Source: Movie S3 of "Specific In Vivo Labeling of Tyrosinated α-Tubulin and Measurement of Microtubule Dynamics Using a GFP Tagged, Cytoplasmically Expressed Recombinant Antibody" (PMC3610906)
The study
The authors express a GFP-tagged recombinant antibody fragment (scFv) against tubulin, called 2G4-GFP, inside cultured mammalian cells, and test whether it can serve as a live label for microtubules and how it behaves there.

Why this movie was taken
It is a second example of a photobleaching experiment on 2G4-GFP. The cells are most likely LLCPK cells, the line named for the paper's photobleaching figures; this caption does not name the line. Grey level is 2G4-GFP fluorescence, the only channel. Single panel, living cells at 37°C, confocal optical section of about 1.1 µm. The red box marks the region targeted with the 488 nm laser at full power; the caption gives the bleach time as 0.105 min. The printed clock is in minutes and runs from 0.000 to 1.462 min over 20 frames, on average about 4.6 s apart. Scale bar 2 µm.

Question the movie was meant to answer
After the laser pulse, what happens to the fluorescence inside the box and around it, and over what time, if it changes at all?

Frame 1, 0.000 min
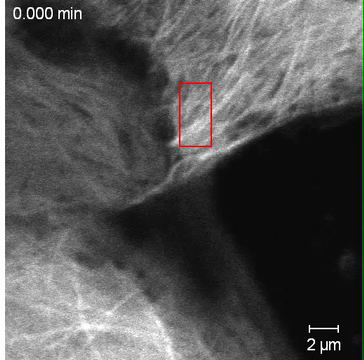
The system is the interphase microtubule network of several touching epithelial cells, read through 2G4-GFP, an antibody fragment made in the cytosol that binds tubulin. Microtubules are polymers of α/β-tubulin dimers that grow and shrink mainly at their plus ends, in equilibrium with a soluble pool. The fragment can therefore ride on polymer, on free dimers, or drift unbound.

Here 2G4-GFP lines many gently curved filaments and bundles that converge on the corner of the targeted cell and run along its free margin, over a substantial haze. That haze probably combines soluble fragment, free or on dimers, with microtubules too crowded to resolve. Neighbouring cells differ in brightness, most likely because they express different amounts. In one, filaments radiate from a bright focus, perhaps a centrosome, though crossing bundles could look similar.

The boxed area, roughly 2 by 4 µm, still holds bright filaments continuous with those outside, so the network is unbleached. The pulse will destroy GFP fluorescence there, ideally leaving microtubules intact. Any return must come from fluorescent molecules entering: cytosolic diffusion should take seconds or less, exchange on standing filaments depends on how tightly the fragment binds, and tubulin turnover in interphase cells typically takes minutes.

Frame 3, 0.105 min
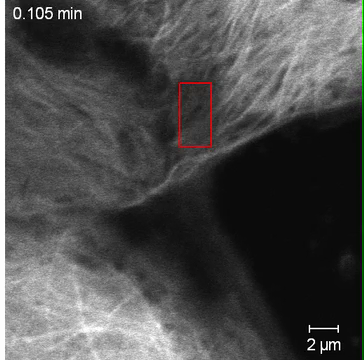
The laser pulse has destroyed about 70% of the 2G4-GFP fluorescence at the corner of the targeted cell. The network was still intact at 0.080 min, so the loss took about 1.5 s or less, far too fast for microtubule turnover. Filaments in the box keep only about a fifth of their contrast, but that remnant has the old pattern, with the same elongated dark gap among the filaments, and filaments beyond the box keep their courses. The cytoplasm and its microtubules therefore most likely stayed in place while their label was bleached.

The loss spills far past the box inside this cell: signal falls to roughly half within 1 µm of the border, two thirds at 1–2 µm and four fifths at 2–3 µm, and the marginal bundle below dims too. The neighbour across the cell border loses only about 5–7% at the same distances. Stray laser light should ignore cell borders, so most of the spill is probably mobile fragment crossing the box during the pulse, bleached molecules leaving and fluorescent ones entering to be bleached in turn. Filaments outside dim along with the haze, which suggests that bound fragment also exchanges quickly.

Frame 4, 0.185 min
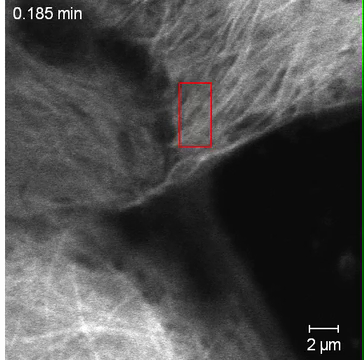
Fluorescent 2G4-GFP has refilled the bleached corner to about two thirds of its earlier brightness in 4.8 s. Oblique streaks have returned in their old positions on either side of the same dark gap, and their contrast recovers to more than half, roughly in step with the overall signal. Had bleached fragment stayed on the microtubules, haze would have returned without filaments. The microtubules therefore probably survived the pulse and are being relabelled in place, as bleached fragments detach and fluorescent ones diffuse in and bind.

New polymer is an unlikely source: plus ends in LLC-PK1 cells grow at about 0.14–0.19 µm per second (PMC5962052), so they would add less than 1 µm, and no front crosses the box.

As the corner and the cytoplasm within about 2 µm of it brighten, cytoplasm 4–8 µm deeper in the same cell dims by about 3–5%, while neighbours stay steady. The bleached and fluorescent pools are thus mixing over several micrometres in seconds, which stray light cannot explain. The visible loss is smaller than the gain, so fragment also came from outside this view or optical section, or some GFP recovered from a reversible dark state.

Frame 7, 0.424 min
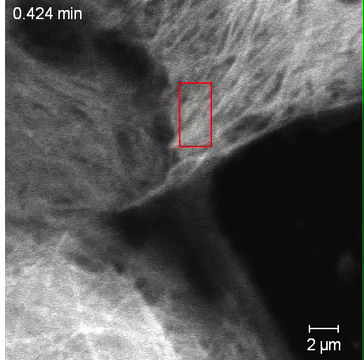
The bleached corner has passed through the slower part of its recovery. By 0.344 min, about 14 s after the pulse, 2G4-GFP in the box is back to roughly 84% of its earlier level relative to deeper cytoplasm, and by 0.424 min it changes little more. The oblique streaks flanking the same dark gap stand out more clearly in their old positions, which strengthens the case for surviving microtubules being relabelled as bound fragments exchange. The cytoplasm beside the box, itself bleached through exchange, recovers to a similar level, so the whole corner refills together.

Growth at typical speeds could now cover roughly 3 µm, so time alone no longer rules out new polymer. However, the streaks strengthen along their length, with no advancing front.

Recovery has slowed after the first 5 s. Fast refilling by soluble fragment followed by slower exchange on polymer would explain this, but so would gradual resupply from a partly depleted, narrow corner. The last rise in brightness is not recovery: unbleached neighbours brighten by about 10% in the same 4.8 s and the bright neighbour's radiating filaments blur, suggesting a focus shift.

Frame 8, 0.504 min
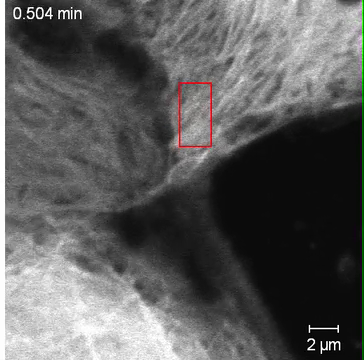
The targeted cell's bleached corner has gained nothing clear over these 4.8 s. About 24 s after the pulse, 2G4-GFP in the box stays near 80–86% of its earlier level relative to deeper cytoplasm or the dimmer neighbour, and the cytoplasm beside it, which was also bleached, sits at a similar or slightly lower level. The oblique streaks still run in line with the filaments outside, but they and the dark gap between them lose contrast. The fast phase of refilling is over, and any remaining exchange on microtubules is too slow or too small to see in one interval.

The larger change is in the bright neighbour, which was never bleached. Its cytoplasm brightens into a nearly even haze, and the radiating filaments and their focus are almost lost. New 2G4-GFP synthesis could not do this in seconds, and microtubule disassembly is unlikely because the dimmer neighbour and the targeted cell brighten at the same time and filament detail shifts in them too. The optical section has probably moved to another level of the cells, supporting the focus shift suspected earlier. Small brightness or sharpness differences in the box therefore cannot be read as recovery here.

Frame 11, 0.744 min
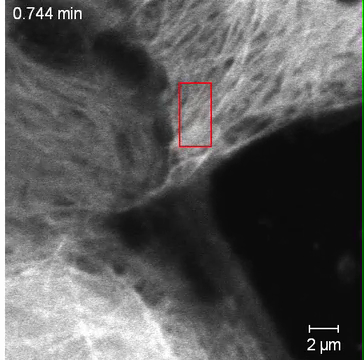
The targeted cell's bleached corner has reached a plateau. About 38 s after the pulse, 2G4-GFP in the box stands at roughly 80–90% of its earlier level relative to unbleached reference areas, and it is as bright as the cytoplasm beside it. That match alone does not mean full recovery, because exchange had bleached the adjacent cytoplasm too. Most of the recovery was over within about 20 s, so most fragment in this corner is mobile, either soluble or binding only briefly. The remaining shortfall is shared by the box and its surroundings, which suggests a partly depleted pool in this corner or the changed focus more than fragment stuck on microtubules in the box.

The filaments in the box sharpen again, but this is weak evidence for continuing exchange, because filaments elsewhere also look crisper. By now plus ends growing at typical speeds could have crossed the whole box, so some new polymer may contribute. The earlier streaks remain the better evidence for relabelling of surviving microtubules.

The bright neighbour regains some filament detail, along its curved edge and across its haze. Filaments vanishing and returning within seconds support a changing focal level, not disassembly.

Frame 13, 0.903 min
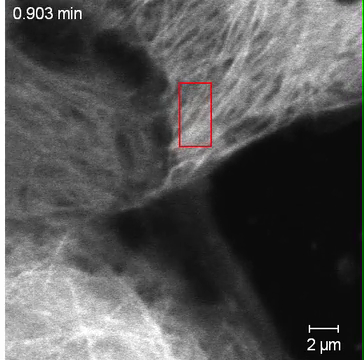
The bleached corner holds its plateau. About 48 s after the pulse, 2G4-GFP in the box remains some 10–15% below its earlier level relative to unbleached reference areas, and oblique filaments cross the box border without a step down in brightness. The pulse bleached the box much more deeply than its surroundings, so tightly bound fragment should have left a dark imprint of the box. None is seen, so any such fragment must be a small part of the signal, although changing focus prevents a precise estimate. The filaments in the box look crisper, but those in the unbleached neighbour sharpen too, so this is not clear evidence of further exchange.

The bright neighbour shows its radiating filaments and their focus again. One filament running about 4 µm outward from the focus became distinct along its length within 4.8 s, when typical plus-end growth would add only about 1 µm. It was probably an existing microtubule or bundle returning to the optical section, which further supports a focus change over disassembly and regrowth. The focus itself may be a centrosome, but crossing bundles remain possible.

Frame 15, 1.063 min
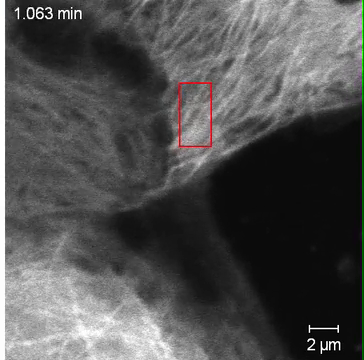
The bleached corner keeps its recovered label without gaining more. About 57 s after the pulse, 2G4-GFP in the box is still a little over 10% below its earlier level relative to unbleached areas, equally bright as or slightly brighter than the cytoplasm beside it, and oblique filaments still cross the border around the same dark gap. All the cells in view dim together over these 9.6 s, which fits focus drifting back or mild imaging bleach and not a loss of label from this corner. Exchange has probably evened out bleached and fluorescent fragment within the corner, leaving it slightly depleted as a whole. Filaments just below the box, at the margin, separate slightly into a clearer fork, which could be small microtubule movements or a change in focal level.

In the unbleached bright neighbour, the filament that had sharpened outward from the focus fades again, while the focus remains and a short oblique filament near the curved edge becomes clearer. A shrinking microtubule could lose about 2 µm in this time at typical LLC-PK1 shortening rates of about 0.2 µm per second (PMC5962052), not the full 4 µm, and this one weakens along its length with no visible retreating tip. It has more likely drifted out of the optical section, though a faster disassembly is not excluded.

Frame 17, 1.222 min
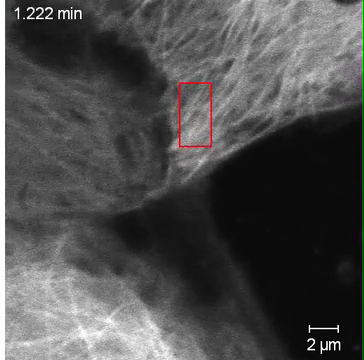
The bleached corner still holds its plateau about 67 s after the pulse. 2G4-GFP in the box stays roughly 12% below its earlier level relative to unbleached areas, no darker than the cytoplasm beside it, and oblique filaments cross its border with no lasting step. The signal shows no late, slow rise, and the box has left no imprint, so a large tightly bound fraction is unlikely. The small shortfall common to the whole corner more likely reflects fluorescent fragment destroyed by the pulse, or the altered focus.

Just below the box, the fork at the cell margin changes shape: its upper branch breaks from the strand nearest the neighbour and shifts by roughly half a micrometre or less, while the lower, oblique branch sharpens. These microtubules are probably bending or sliding slightly, though a change in focal level could do the same.

In the unbleached bright neighbour, the filament running outward from the focus reappears along its length within 4.8 s and stays visible, and the short oblique filament near the curved edge sharpens. Such a quick return on the same course argues against the disassembly left open in the last note: this was most likely one persisting microtubule or bundle moving in and out of the optical section.

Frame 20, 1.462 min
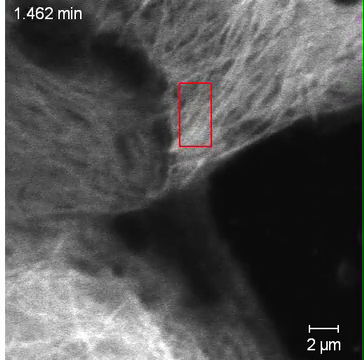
The bleached corner ends the recording still at its plateau, about 81 s after the pulse. 2G4-GFP in the box is at roughly 86–89% of its earlier level relative to unbleached areas, no darker than the cytoplasm beside it, and oblique filaments continue across the border around the same dark gap. Nearly all recovery came within the first 20 s, and about 60 s of plateau followed. That is faster than the minutes interphase tubulin turnover typically takes, so the fragment probably binds microtubules only briefly and exchanges on standing polymer. Soluble fragment alone could explain the return of haze, but not of filaments in their old places, so both pools probably contributed; the movie cannot give their separate rates.

Below the box, the marginal strands rearrange again by a fraction of a micrometre, consistent with slight bending or a focus change.

In the unbleached bright neighbour, the filament outward from the focus stays visible for about 10 s, then blurs into haze by the last frame along with the focus and nearby filaments, as the neighbour brightens by about 8% in that one interval. This joint change again suggests a focus shift rather than disassembly.

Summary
2G4-GFP labels a dense interphase microtubule network over a haze, probably soluble fragment plus unresolved polymer. Before the pulse, the targeted cell's filaments converge on its corner and line its free margin.

By 0.105 min the laser has removed about 70% of the signal in the box and dimmed the same cell's cytoplasm out to 3–4 µm, with little change in touching neighbours. By 0.185 min, about 5 s later, the box is back to about two thirds, with streaks in their old places; as it brightens, cytoplasm 4–8 µm deeper in the same cell dims by 3–5%. Recovery reaches about 84% by 0.344 min and then levels off. From 0.424 to 1.462 min the box stays at roughly 80–90% of its earlier level relative to unbleached areas.

The simplest reading is that fluorescent fragment diffuses in and exchanges within seconds on microtubules that probably survived, while bleached fragment spreads out. Return along the filaments without an advancing front makes plus-end growth an unlikely main source. Filament detail and brightness in all cells vary from 0.424 min on, most likely through focus changes.

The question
Fluorescence in the box falls sharply by 0.105 min, regains about half of the loss by 0.185 min, and is largely recovered by 0.344–0.424 min, followed by about 60 s of plateau. The dimmed surroundings recover over the same period. Matching the adjacent cytoplasm is not full recovery, since that was bleached too; the whole corner ends some 10–15% low, probably through depletion of its pool or changed focus.

The spread beyond the box is mostly mobile fragment: the neighbour at equal distance loses only about 5–7%, and the dimming moves deeper into the cell as the box refills. In the study's Tau-GFP movie, a similarly deep bleach dims the first micrometre outside to about 76%, against about half here, and the box returns more slowly (about 48% after 5 s, 67% after 30 s). Its box and conditions differ, so this is supporting evidence only. The study's other 2G4-GFP movie repeats the fast return.

Filament recovery favours rapid binding and release. Soluble fragment supplies much of the signal, and GFP may partly recover from a dark state, which can act within seconds (PMC4169462). Separate rates and a small immobile fraction cannot be read here.

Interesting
1. The far end of the tapered marginal strand beside the box grows fainter, by roughly a quarter over its last 1–2 µm, and shifts by about 0.3 µm, but a thin line persists. The fading starts with the focus change at 0.424–0.584 min, so focus is the likeliest cause; shortening microtubules or a retracting process are possible. Confidence is low. Z-stacks with membrane and plus-end (EB3) markers would test this.

2. Marginal strands below the box form a fork from the start, and its upper branch shifts by up to half a micrometre after about 1 min. Microtubules may be bending or sliding under motor or actomyosin forces. Confidence is low to moderate. Fast z-stacks in unbleached cells, with and without dynein or myosin II inhibition, would separate force, laser effects and focus.

3. Elongated dark gaps keep their places among filaments, in and beyond the box, through bleaching and recovery. They may be organelles, such as mitochondria or ER, that exclude the fragment. Persistence is fairly certain for the largest gaps, identity is a guess. Co-imaging organelle dyes would test it.

